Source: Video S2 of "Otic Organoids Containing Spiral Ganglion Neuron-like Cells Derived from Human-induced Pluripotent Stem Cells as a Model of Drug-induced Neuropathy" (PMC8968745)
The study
The authors turn human induced pluripotent stem cells (apparently line WD39 here) into otic (inner ear) organoids by 2D then 3D culture. They examine the neuron-like cells on the organoid surface with staining, electrical recording and live imaging, and test drugs on them.

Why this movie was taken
It is part of testing how these cells behave physiologically. Organoids were treated with AAV-syn-GCaMP6s, so the synapsin promoter drives the calcium sensor GCaMP6s (greyscale, brighter when calcium rises), and imaged two weeks later on a Nipkow disk confocal (488 nm excitation). Single panel. Printed labels give the bath solution, 3K then 20K (presumably 3 and 20 mM potassium), and a clock from -15.00 to 74.70 s; zero is presumably the solution switch. About 0.3 s per distinct frame, inferred from the clock; many frames are duplicated. No scale bar. The paper also uses 40 mM potassium; the label here says 20K. The file has no descriptive caption.

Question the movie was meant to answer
Does GCaMP6s fluorescence change when extracellular potassium is changed and, if so, where and when?

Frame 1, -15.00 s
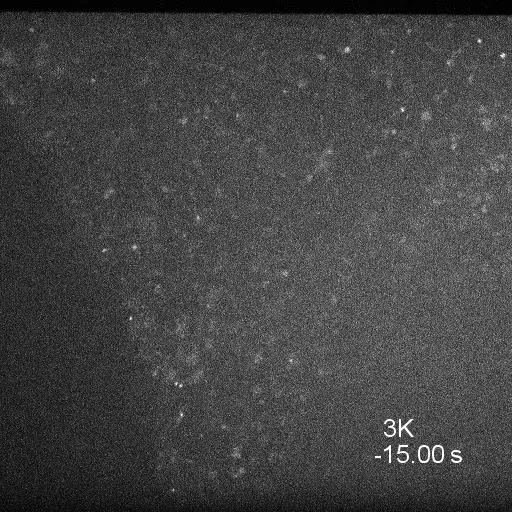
The neuron-like cells on the surface of this human otic organoid are in low-potassium bath solution, and most appear to be at low resting calcium. Because the synapsin promoter drives GCaMP6s, the signal should come mainly from cells with a neuronal programme; unlabelled neighbours, probably including epithelial or supporting-type cells, would not be seen.

With potassium presumably at 3 mM outside and, as in typical neurons, near 140 mM inside, the potassium equilibrium potential is close to -100 mV, so resting potassium conductance holds the membrane negative and voltage-gated calcium channels mostly shut. Raising potassium to 20 mM would move that potential to about -50 mV. Cells with a resting potassium conductance should depolarise, and those that also have functional calcium channels should admit calcium and brighten. The step therefore tests excitability without needing synaptic input.

At present the sensor is faint: scattered soma-sized patches barely exceed the background, and a few thin streaks are probably neurites. The small, sharp bright points could be cells or processes with high calcium, but also dying cells or autofluorescent granules; a response to potassium would help separate these. The dark flank probably lies beyond the organoid's edge or out of focus. One frame cannot exclude spontaneous activity, and dim regions may hold silent expressing cells.

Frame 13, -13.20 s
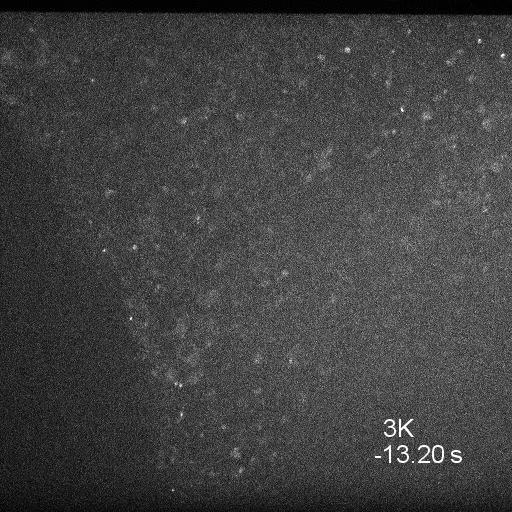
The neuron-like cells stay quiet at rest in low potassium: over these 1.8 s no soma shows a calcium rise that stands clear of the frame-to-frame noise, and no wave or synchronous flash crosses the organoid surface. GCaMP6s signals in other neurons usually outlast one 0.15 s sampling step, so a strong burst in a well-expressing cell should have been seen. Single action potentials or small calcium entries could still be lost in this noise, so the cells are not shown to be electrically silent.

The sharp bright points hold their place and roughly their brightness, which argues against brief spontaneous transients in them, but still fits steadily high calcium, dying cells or autofluorescent granules. Some of the faintest streaks I called probable neurites are not consistently distinct from the noise, so that identification is weaker than I suggested. This steady stretch begins the baseline for judging the potassium step.

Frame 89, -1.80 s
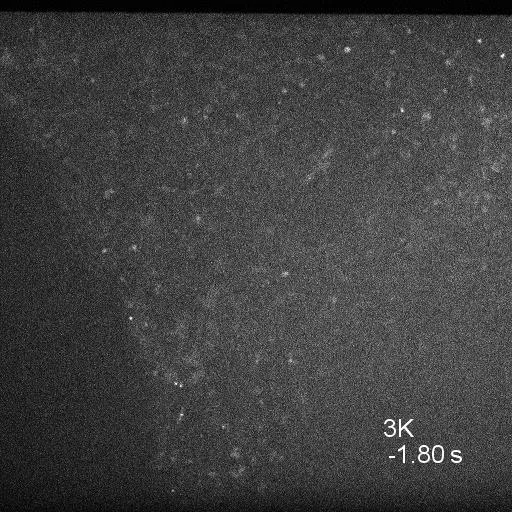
The neuron-like cells remain at rest in low potassium right up to 1.8 s before the clock's zero. Over these 11.4 s, no soma brightens beyond the flicker between neighbouring frames, and no coordinated calcium rise crosses the organoid surface. The expressing cells are therefore probably not bursting together, and their membranes are probably negative enough to keep most voltage-gated calcium channels closed. Immature or poorly connected cells could look the same, as could sparse single spikes too small for this dim signal to reveal.

One thin, oblique streak among the somata keeps its place and direction throughout, so it is probably a neurite bundle or an elongated cell; my doubt about the faintest streaks does not extend to this one. Its slightly crisper outline now is within the noise and need not mean calcium entry. With no clear upward drift in the cells, a sustained brightening after the switch could be credited to potassium more confidently.

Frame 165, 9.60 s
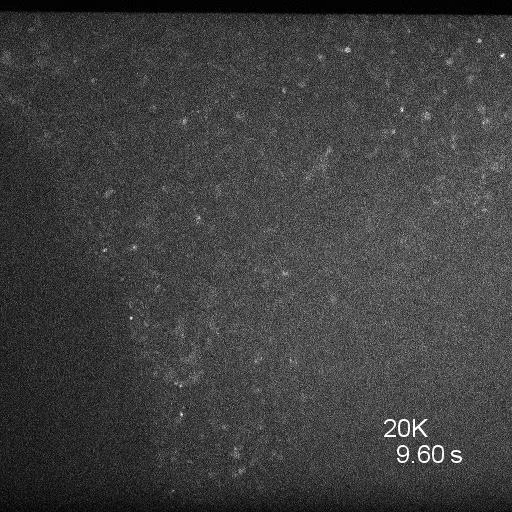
The neuron-like cells have not visibly responded to the label's change to 20K: 9.6 s after the clock's zero, neither their somata nor the oblique streak shows a calcium rise beyond the frame-to-frame flicker. A few points look weaker now, including one of a close pair near the organoid's edge, but such single-frame dips are within the noise or could be a slight focus change.

The sensor is unlikely to cause this delay, since GCaMP6s in other neurons reports strong calcium entry within about a second. Potassium travelling through tubing could explain some of it, but in the study's 40K recording of this same field a neuron responds about 2 s after the label changes. If the solution is delivered the same way here, potassium has probably begun to reach the cells, and the depolarisation is still too small, or building too slowly as the bath mixes, to open many calcium channels. A later brightening would fit a threshold approached slowly; continued silence would favour weak excitability or poor sensor expression.

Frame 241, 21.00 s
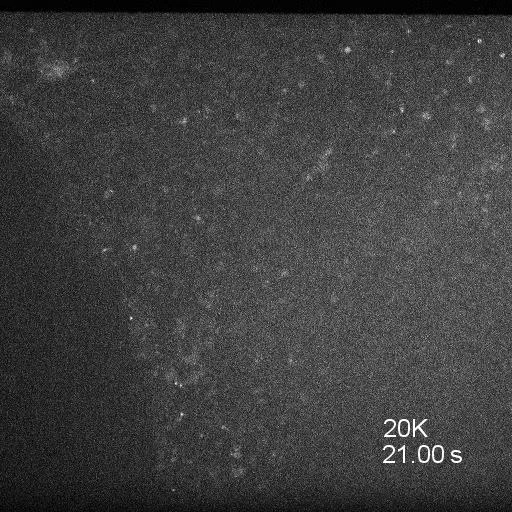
One neuron-like cell near the organoid's edge now shows the first clear calcium rise: its broad soma begins to brighten at about 15.3 s, reaches half its rise by about 16 s and stays bright through 21.00 s. Thin processes running out from it brighten at the same time and a darker, nucleus-like spot lies within the soma, so this is probably a single neuron filling with calcium throughout. Known GCaMP6s kinetics make a single spike unlikely to hold the signal up this long, so calcium is probably still entering, through repeated firing or voltage-gated channels held open by depolarisation. In cultured cortical neurons 10 mM or more potassium stops spiking yet keeps calcium raised (PMC7711227), which favours the second route.

The lag of 15 s, followed by a rise within 2 s, fits potassium building up slowly until a threshold is crossed. The sharp points stay steady, so a drift into focus is unlikely, but with one responder a coincidental spontaneous event is not excluded.

The other somata, the oblique streak and the sharp points do not brighten beyond flicker. Their cells may be less excitable, weakly expressing or not yet depolarised enough; the unresponsive points look more like granules or dying cells. The close pair near the edge is visible again, so its earlier dip was noise.

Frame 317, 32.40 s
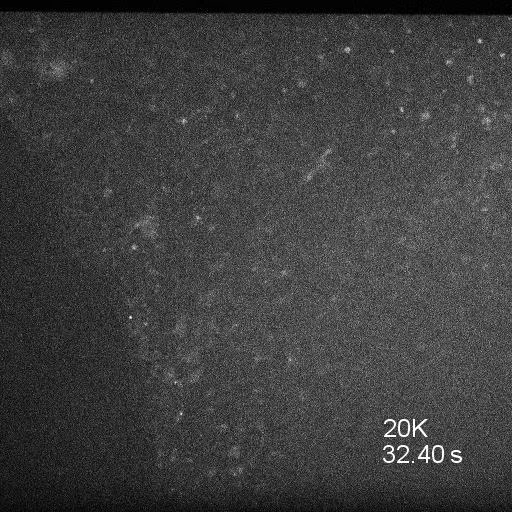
A second neuron-like cell, or small cluster, now raises its calcium: a diffuse patch well away from the first responder, also near the organoid's edge, starts to brighten at about 31.65 s and is clearly bright at 32.40 s. The sharp point beside it barely changes, which argues against a focus shift. It has been caught only at its onset, so whether this is a brief transient or sustained entry is still open.

The first responder has stayed bright for about 17 s. Its signal is about a quarter lower than at 21 s, but the tissue moved slightly and lost some sharpness between about 24 and 29 s, so only part of that fall need be calcium. Entry probably continues there, with extrusion and channel inactivation limiting it. The oblique streak looks brighter during the same movement and fades afterwards, so it gives no clear evidence of calcium entry into that neurite or cell.

Two quiet-at-baseline sites turning on after the switch make a potassium effect more likely, though spontaneous activity is not excluded. Their onsets differ by about 16 s and nothing visible spreads between them, so each probably crosses its own threshold, set by local potassium delivery and excitability. Most other somata remain unresponsive.

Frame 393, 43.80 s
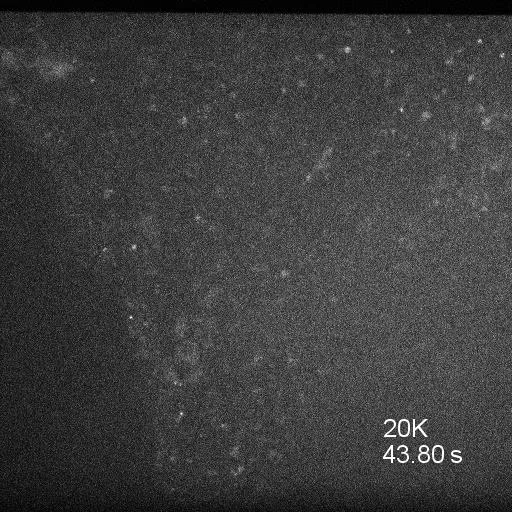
A neighbour of the first responder, at the organoid's very edge, now fires off its own calcium rise: its soma, steady until then, brightens abruptly from about 37.8 s, peaks near 39.5 s and is almost back to its starting level by 43.80 s. It lies beside the first responder, apparently joined to it by a process, so spread from that cell is possible, but a 22 s gap between their onsets fits a separate, later threshold at least as well.

The second responder ends its rise while the bath is still labelled 20K: it peaks at about 33 s, falls steeply to 37 s and by 41 s keeps only a small excess over rest. The sharp point beside it persists, so loss of focus is unlikely. Calcium entry has fallen below extrusion, perhaps as channels inactivated or a burst of firing ended.

The first responder behaves differently: it remains bright more than 28 s after onset, stepping up slightly at 35-37 s, so entry there is being maintained.

Within the loose ring of patches farther along the edge, one round, rimmed cell brightens slowly from about 37 s while a patch beside it does not. This is a weak, gradual rise, as expected if its membrane is creeping toward calcium-channel threshold. Most other cells remain unresponsive, so the response is still patchy rather than organoid-wide.

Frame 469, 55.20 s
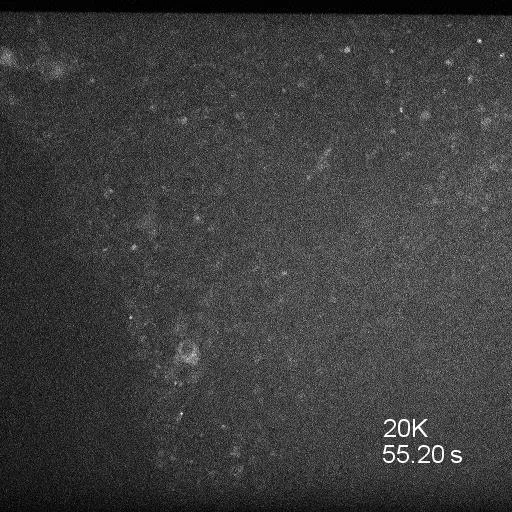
A further neuron-like cell now raises its calcium: within the loose ring of patches along the organoid's edge, the rimmed cell that had been brightening slowly jumps at about 50.1 s, reaches half its rise within 0.5 s and stays bright through 55.20 s, dipping briefly near 53 s. Its rim outshines a round, darker centre, as expected if GCaMP6s fills the cytoplasm but is excluded from the nucleus, so this is probably one large soma; the same outline is faintly present at rest. A slow climb followed by an abrupt jump fits a membrane depolarising gradually until calcium channels or action potentials are engaged.

The first responder stays bright almost 40 s after onset. Its neighbour at the edge has switched on again twice, rising from about 45 to 47 s, dipping near 50 s, then climbing to a higher peak near 55 s. The steady cell next to it rules out focus, so this neighbour is cycling between calcium entry and clearance, perhaps through bursts of firing. The second responder, which had fallen almost to rest, is very slowly brightening again.

An onset about 50 s after zero makes slow potassium delivery alone a weaker explanation; differing thresholds and gradual depolarisation probably contribute. Most other cells remain unresponsive.

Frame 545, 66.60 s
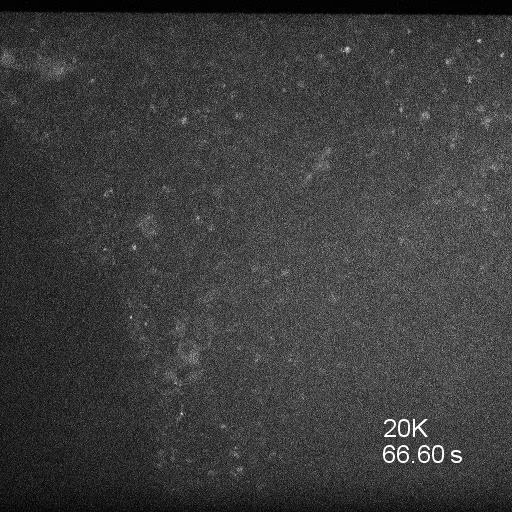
The rimmed cell that switched on last is now bringing its calcium down, still in 20K: its signal falls from about 55 to 61 s and levels off near 64 s at roughly a third of its peak rise. Nearby sharp points persist and the first responder stays bright, so bleaching or loss of focus is an unlikely cause. Entry has fallen below extrusion, perhaps because a burst ended. Channel inactivation by steady depolarisation is a weaker explanation than usual, since in the study's 40K recording of this field the same cell, more strongly depolarised, holds its plateau for about a minute.

The second responder does the opposite: it continues a slow climb and by 66.60 s has regained more than half of its first peak. A ramp this gradual fits slowly increasing calcium entry rather than a second burst.

The edge neighbour keeps cycling, with another small peak near 61 s and a trough near 66 s, while the first responder beside it stays steadily raised about 50 s after onset. Cells bathed in the same solution therefore show quite different calcium dynamics, which fits differing channels and thresholds near a borderline depolarisation. Most other cells show no clear response.

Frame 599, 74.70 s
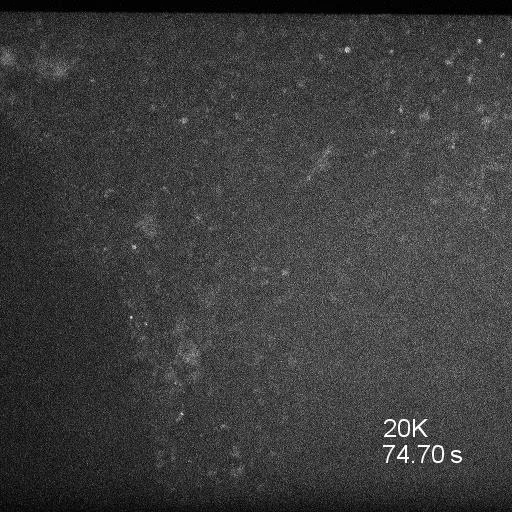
The responding cells are still active in 20K, and not all are in a steady state: over these 8.1 s no new soma switches on and none switches off, but the rimmed cell farther along the edge brightens again slowly, its excess over rest growing by about a third. Slow clearance cannot raise a signal, so calcium entry there must be increasing or release from stores contributing. The second responder has climbed to a plateau at more than half its first peak. The edge neighbour cycles on, with peaks near 67.5 and 73.5 s, about 6-8 s apart as in its earlier cycles.

The first responder keeps its raised signal almost 60 s after onset, so calcium entry there probably still balances extrusion, perhaps through channels that inactivate incompletely. Impaired calcium clearance in a stressed cell could look similar.

By the movie's end, the visible answer is four delayed, staggered calcium responses near the organoid's edge: one sustained, one cycling, and two that peak, fall and slowly rise again, while most cells stay unresponsive. All follow the switch. In the study's 40K recording of this field the same four cells respond within about 7 s, so chance spontaneous activity is an unlikely explanation. Silent cells may lack excitability, or express too little sensor to show it.

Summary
Neuron-like cells on this otic organoid carry synapsin-driven GCaMP6s, so brightening reports rising calcium, presumably mainly in cells with a neuronal programme. Raised external potassium should depolarise them and open voltage-gated calcium channels; extrusion and channel inactivation should limit the rise.

From -15.00 s to the switch, in 3K, no cell shows a clear transient. After the switch to 20K no soma responds for about 15 s. Four cells near the organoid's edge then respond in turn. The first, a neuron whose processes brighten with it, rises at 15.3 s and stays raised to 74.70 s. The second rises at 31.65 s, peaks near 33 s, falls almost to rest by about 42 s, then slowly climbs back to more than half its first peak. The first cell's edge neighbour switches on at 37.8 s, then cycles up and down roughly every 6-8 s. The last, a rimmed cell farther along the edge, creeps up from about 37 s, jumps at 50.1 s, falls between about 55 and 64 s, and is slowly rising again at the end. Most other cells show no clear response.

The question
GCaMP6s fluorescence does change after the switch to 20K, in four cells near the organoid's edge, with onsets at about 15, 32, 38 and 50 s. The -15.00 and -1.80 s frames show quiet sites; 32.40 s shows the first two active, 55.20 s the first, the edge neighbour and the rimmed cell, and 74.70 s all four above rest. There is no organoid-wide rise.

This movie alone has a short baseline, no return to 3K and no unswitched control. The study's 40K recording shows the same field and supplies part of what is missing: the same four cells respond in the same order, within about 2 to 7 s, with rises in the first, second and rimmed cells some one and a half to two times larger as displayed. These cells are also quiet in 3K before both switches, so whichever recording came first, they had recovered. Potassium is therefore the probable cause, and 20 mM probably only just depolarises these cells enough. Potassium at the cells is still not measured, and no channel blocker is used in these two recordings.

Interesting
1. The four cells switch on in the same order in 20K and in 40K, spread over 35 s in the first and 5 s in the second. A fixed ranking of thresholds could do this, reached slowly when the final depolarisation is only marginal; so could a fixed delivery path. The edge neighbour, beside the earliest cell, responds third both times, which favours thresholds. Moderate confidence. Reversing the flow with a tracer dye in the bath would separate the two.

2. The edge neighbour cycles every 6-8 s while the cell beside it, apparently joined to it by a process, holds a plateau. I am confident the time courses differ, because one focus change could not do both. Bursting against steady calcium-channel opening is a guess. Tetrodotoxin should stop the cycling and spare the plateau if that is right; L-type channel blockers should lower the plateau.

3. The rimmed cell creeps up for about 13 s before its jump, then falls in 20K but holds its plateau in 40K. This argues against simple depolarisation-driven inactivation as the cause of the fall, and suggests a membrane hovering near threshold. Moderate confidence. Patch recording from this kind of cell during stepped potassium, with imaging, would test it.

